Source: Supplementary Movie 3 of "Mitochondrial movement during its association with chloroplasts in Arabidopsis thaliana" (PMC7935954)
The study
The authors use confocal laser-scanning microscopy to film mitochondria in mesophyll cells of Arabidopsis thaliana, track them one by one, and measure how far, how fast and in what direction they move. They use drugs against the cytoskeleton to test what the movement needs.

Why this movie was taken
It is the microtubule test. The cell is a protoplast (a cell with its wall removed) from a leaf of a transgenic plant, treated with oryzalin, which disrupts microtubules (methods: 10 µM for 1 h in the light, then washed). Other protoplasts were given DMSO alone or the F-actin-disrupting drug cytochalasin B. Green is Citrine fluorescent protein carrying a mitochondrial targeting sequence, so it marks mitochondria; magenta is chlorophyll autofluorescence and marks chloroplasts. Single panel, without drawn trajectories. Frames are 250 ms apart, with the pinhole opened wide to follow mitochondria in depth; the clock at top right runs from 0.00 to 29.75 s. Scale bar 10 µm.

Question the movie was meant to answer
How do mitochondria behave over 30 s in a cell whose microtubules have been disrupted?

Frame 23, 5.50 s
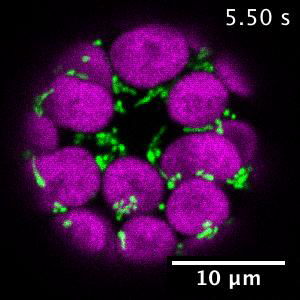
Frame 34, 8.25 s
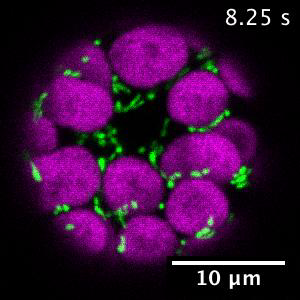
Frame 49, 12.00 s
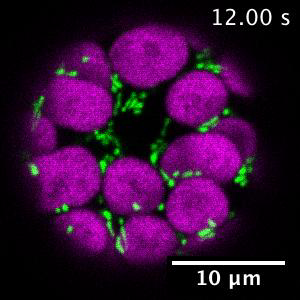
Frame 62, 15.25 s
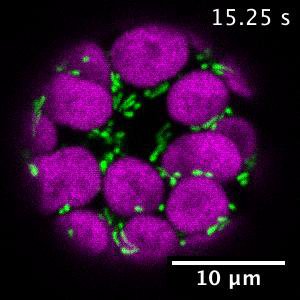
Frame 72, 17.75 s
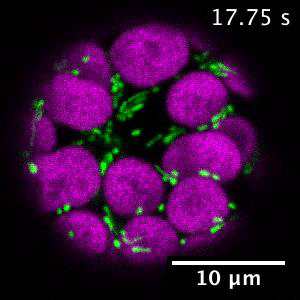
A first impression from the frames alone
Thin mitochondrial extension reaches a neighbour, which then moves back along it. Seen: a dim thin extension lengthens for many seconds, far more slowly than the usual runs, touches a rounded neighbour by about 23.5 s, and after about 26.5 s that neighbour moves along its line toward the sending mitochondrion. Known: plant mitochondria can form thin protrusions (matrixules), linked to ER movement. Inference: the sequence extend, touch, draw together could mean a mechanical or matrix link. A shared track or a thin mitochondrion sliding past would look similar.

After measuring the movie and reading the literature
Thin mitochondrion slides up, touches, then backs off
In one plant cell treated with a microtubule drug, a thin dim mitochondrial strand creeps along the cell edge, meets a bright neighbour and pulls back faster than the neighbour follows, so this single event looks more like two mitochondria using the same path than one pulling the other.

Cause cannot be tested here: the movie labels only the mitochondrial matrix, in one plane with a wide pinhole. Contact itself may be projection. Everything below is one event in one cell.

Mitochondria in leaf cells run on actin and often meet. The claim was that one sent out a thin extension, touched a neighbour, and the neighbour was drawn in along it.

What is seen is largely as described. From about frame 28 a strand roughly 0.3 µm wide grows down the left cell edge at 0.22 µm/s, much thinner and dimmer than the neighbour. It meets the neighbour at frames 92-97. The neighbour later runs up the edge, peaking at 1.03 µm/s in frame 114.

The link is not supported. After contact the tip withdraws at about 0.28 µm/s and leaves the neighbour behind: their distance grows from 0.86 µm at frame 97 to 1.57 µm at frame 111, and light between them falls to 16-17 grey levels, against 32-47 in the strand and 4-11 in background. The neighbour had also shifted the same way before any contact, partly by rounding up.

Three measurements go the other way. The slow creep starts within about 1 s of contact. During the fastest run, light between the two is back to 45-50. The distance then closes to 0.84 µm. An invisible elastic tether would fit these; so would a neighbour setting off along a shared route past a dim third body that sits there from frame 1.

The strand's origin is less simple than an outgrowth. In frames 1-11 a second dim mitochondrion comes down the edge and disappears behind the bright rod; the strand appears below it along the same arc. The authors' track 79 begins near that mitochondrion and ends at the strand's lower end; track 39, the neighbour, continues the arc. I infer a thin mitochondrion sliding or stretching through, but identity is lost in the overlap and a true matrixule remains possible.

The sequence was seen in 0 of 2 usable independent movies (DMSO, cytochalasin); the leaf movie was unusable.

The paper plots these movements as ordinary migration (Fig. 4, Movie 4). Supplementary Figs 3, 4 and 13 pool speeds, distances and MSD only. Thin extensions with snap-back are published for Arabidopsis (PMC4585081), and chance co-movement is a recognised caution (PMC7125145). This is most likely an ordinary encounter, worth little follow-up without ER label and z-stacks.

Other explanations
1. Matrixule (outgrowth of the upper mitochondrion, drawn out and withdrawn). For: near-resolution width, steady growth, withdrawal. Against: another mitochondrion had just entered the overlap. About 35%; known kind of structure, and compatible with no pulling.

2. Matrix-filled link pulling the neighbour. For: creep begins within about 1 s of contact while the tip withdraws; separation closes at the end. Against: distance nearly doubles first while light between falls to near background; peak speed (1.03 µm/s) is well above the tip's own withdrawal (0.28 µm/s); same-way motion before contact. About 7%.

3. Unlabelled ER or outer-membrane tether, stretching then recoiling. It would fit delay, widening, then rapid closing. Matrix Citrine cannot show it. About 15%, not excluded.

4. No real contact, different depths. Wide pinhole, dim third body. About 25%, overlapping with the best explanation.

5. Artefact (drift, splice, bleed-through). Unlikely: smooth motion, no repeated frames, strand well above local chloroplast background of 7-11.

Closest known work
Nearest: PMC4585081 (opened, passages): Arabidopsis mitochondria with transient thin extensions (matrixules), stretching by ER, snap-back, and fusion shown by photoconverted matrix mixing. Same: thin extension and withdrawal. Different: seedling/hypocotyl cells, hypoxia, sugar and mutants, ER imaged. Left as new: one neighbour following a withdrawing strand in an oryzalin-treated mesophyll protoplast, with no evidence of cause.

PMC7125145 (opened, passages): mitochondria tethered to ER by optical tweezers in tobacco; warns that correlated motion may be random collision. Different method and cell.

PMC8136767 (opened, passages): encounters between individual mitochondria are routine in Arabidopsis hypocotyl. Different: colocalisation of tracked individuals, not strands.

PMC10998583, PMC7478960 (abstract only): force-drawn mitochondrial tubules in animal cells. PMC5815851 (abstract only): stromule direction correlates with chloroplast movement; different organelle.

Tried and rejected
Automatic thin-ridge detector: fired 386 times in oryzalin and 536 in DMSO, mostly on ordinary mitochondria, so it gives no event rate. Threshold tip tracking failed after about frame 77 when strand, dim body and neighbour merged; later positions come from profiles. Intensity conservation inconclusive. Leaf movie unusable. First script failed on a missing module. My earlier wording that the neighbour overtakes the tip, and runs fastest across a dark gap, was wrong and is withdrawn after a check.

